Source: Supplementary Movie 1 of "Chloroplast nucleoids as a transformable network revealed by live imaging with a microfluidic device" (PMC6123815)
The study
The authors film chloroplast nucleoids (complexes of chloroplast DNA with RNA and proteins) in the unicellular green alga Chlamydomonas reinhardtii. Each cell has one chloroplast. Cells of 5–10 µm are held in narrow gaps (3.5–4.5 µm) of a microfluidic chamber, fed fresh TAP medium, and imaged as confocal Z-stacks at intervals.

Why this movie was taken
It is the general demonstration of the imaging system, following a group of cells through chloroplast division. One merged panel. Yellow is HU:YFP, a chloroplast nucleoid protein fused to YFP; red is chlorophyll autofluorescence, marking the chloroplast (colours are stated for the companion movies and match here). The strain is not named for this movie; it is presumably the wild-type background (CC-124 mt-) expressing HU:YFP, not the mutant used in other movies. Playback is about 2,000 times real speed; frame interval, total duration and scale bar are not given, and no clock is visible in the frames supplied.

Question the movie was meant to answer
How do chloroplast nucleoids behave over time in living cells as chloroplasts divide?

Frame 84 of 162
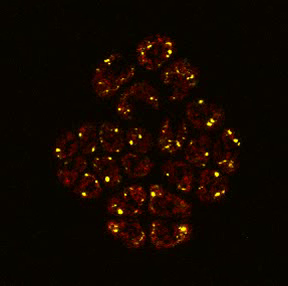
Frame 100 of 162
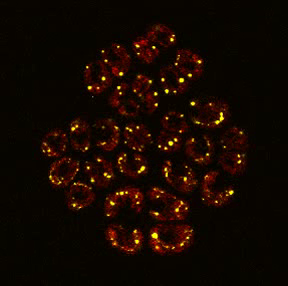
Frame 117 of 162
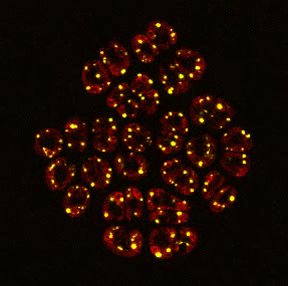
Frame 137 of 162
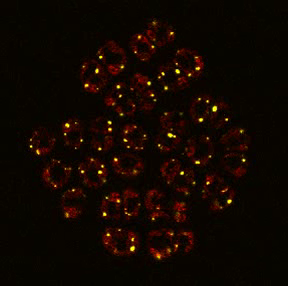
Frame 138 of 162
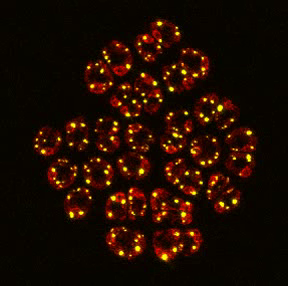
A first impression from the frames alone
Sister halves of one cut chloroplast hold different nucleoid forms at the same time. Seen: after the cut, one half holds a few round HU:YFP globules while the other keeps thin branching threads. The halves then converge on globules. Before the cut, the chloroplast carried one long strand. Inference: compaction may be set inside each compartment once it is isolated, for example by local DNA-protein packing or replication state, rather than by a cell-wide cycle signal. Alternative: the halves lie at different depths, and only one shows its thread-bearing face.

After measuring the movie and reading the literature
One half keeps a DNA thread slightly longer
In one of the two freshly cut algal chloroplasts examined closely, the larger half held round DNA clumps while the smaller half held a round clump plus a thin thread that took about 15 more distinct movie frames to bead up; why is untested.

Tests that would settle the cause are missing: no slices, no envelope or DNA marker, no blocked division, no count over many pairs. What follows concerns one sister pair.

A dividing Chlamydomonas chloroplast spreads its DNA bodies into a network and gathers them into globules afterwards; the paper shows this. Here one outer chloroplast is cut at frame 103-104. The left half holds round spots. The right half holds a round globule and a thin curved thread. In 13 non-repeat frames from 104 to 118, the right half is the more elongated in 11-13 at thresholds 40-100, but in only 8 at 130. Blobs elsewhere are not smeared enough to imitate it. At frame 103 the left is more elongated, at 110-112 the halves nearly match, and one right spot stays speckled to 157. So the contrast is globules against globule plus thread, brief, and branching is not secure.

The reading that each compartment sets its own compaction once isolated is not supported. Unevenness is visible before the cut: at 98-100 the strand has a thick end left and a thin beaded tail right. Both forms also coexist in the right half. An uncut neighbour beads by eye, but its effective signal area rises and long pieces recur, so it cannot refute local control.

The simplest account is an uneven cut of a graded strand, then ordinary condensation; this is inferred. Against it, the YFP share at frame 101 barely exceeds the chlorophyll share (0.60 v 0.57), and the left:right ratio, 1.6 at 101, rises to 3.4 at 104 and falls to 1.4 at 130. The right-half signal doubles after 103, and the thread lies on the rim of a dark hole, so depth remains a serious rival. Boosted green shows no thread in the left half.

The contrast was seen in 1 of 2 cut pairs examined closely and cleanly in 0 of 3 other movies. In moc, sisters do differ in form, and the paper reports this and links it to nucleoid size. Its model of cores joined by fibres already allows globule and thread together. Supplementary Fig. 1b shows this colony but not this event. Fig. 4, EdU labelling, was not opened. The reviews and the Arabidopsis paper opened describe networks, with no sister timing in the passages read.

Verdict: a small asynchrony, probably real in the image, in one pair; a new case of a known behaviour, cause untested. Scoring many wild-type pairs in stacks would decide whether lag follows inherited share.

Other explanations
Depth or viewing angle (about 30%): For: the thread edges a dark hole; no slices; saturated display; the right-half signal doubles after frame 103 and the left:right ratio drifts from 3.4 to 1.4. Whether frames are projections or single slices is not stated. Against: the thread is followed while it beads, and boosted green shows no thread by eye in the left half in the frames viewed.
Compaction set by each compartment once isolated, the first reader's reading (about 10%): For: the halves differ while sharing one mother wall and time. Against: the strand was uneven before the septum and both forms coexist in one half. Not directly tested; the uncut-neighbour check is mixed and does not refute it.
Local replication in the small half, as in the moc result (about 5%): For: the half with less signal has the thread and gains signal afterwards. Against: no DNA or EdU label, and display signal also rises across the field.
Noise or smear for the elongation itself: unlikely for 104-118 (11-13 of 13 frames at thresholds 40-100), though only 8 of 13 at 130.

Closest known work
Nearest: PMC6123815 (opened), the source: same alga, marker and cycle; reports sister differences in form for the moc mutant only. Left as new: one wild-type pair with a brief lag, not discussed there. PMC2923531 (opened, passages): Arabidopsis nucleoids form filament networks in dividing chloroplasts; no sister timing in the passages read. PMC13108849 (opened, passages): review restating the Chlamydomonas network stage. PMC4154389 (opened, passages): review of plastid nucleoid structure; passages read do not address sister timing. PMC3613479: could not be opened; title only, replication regulated independently of chloroplast division; lead only.

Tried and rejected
Uncut neighbour as a control: by eye it beads, but effective area rises and long objects recur, so it was demoted to weak evidence. Threefold inherited YFP as a fixed share: rejected, the ratio moves between 1.4 and 3.4. Effective area as compaction index: dominated by saturated blobs and brightness. Threshold 130: thread breaks, 8 of 13 only. Field-wide smear control: weak horizontal bias (0.06-0.32), no change in aspect ratio that would make the thread. Movie 2 quadrant elongation: touching spots merge, neither supports nor refutes. Second cut pair, lower right of right brood: one half has a very large globule, both hold beads; clean contrast absent.

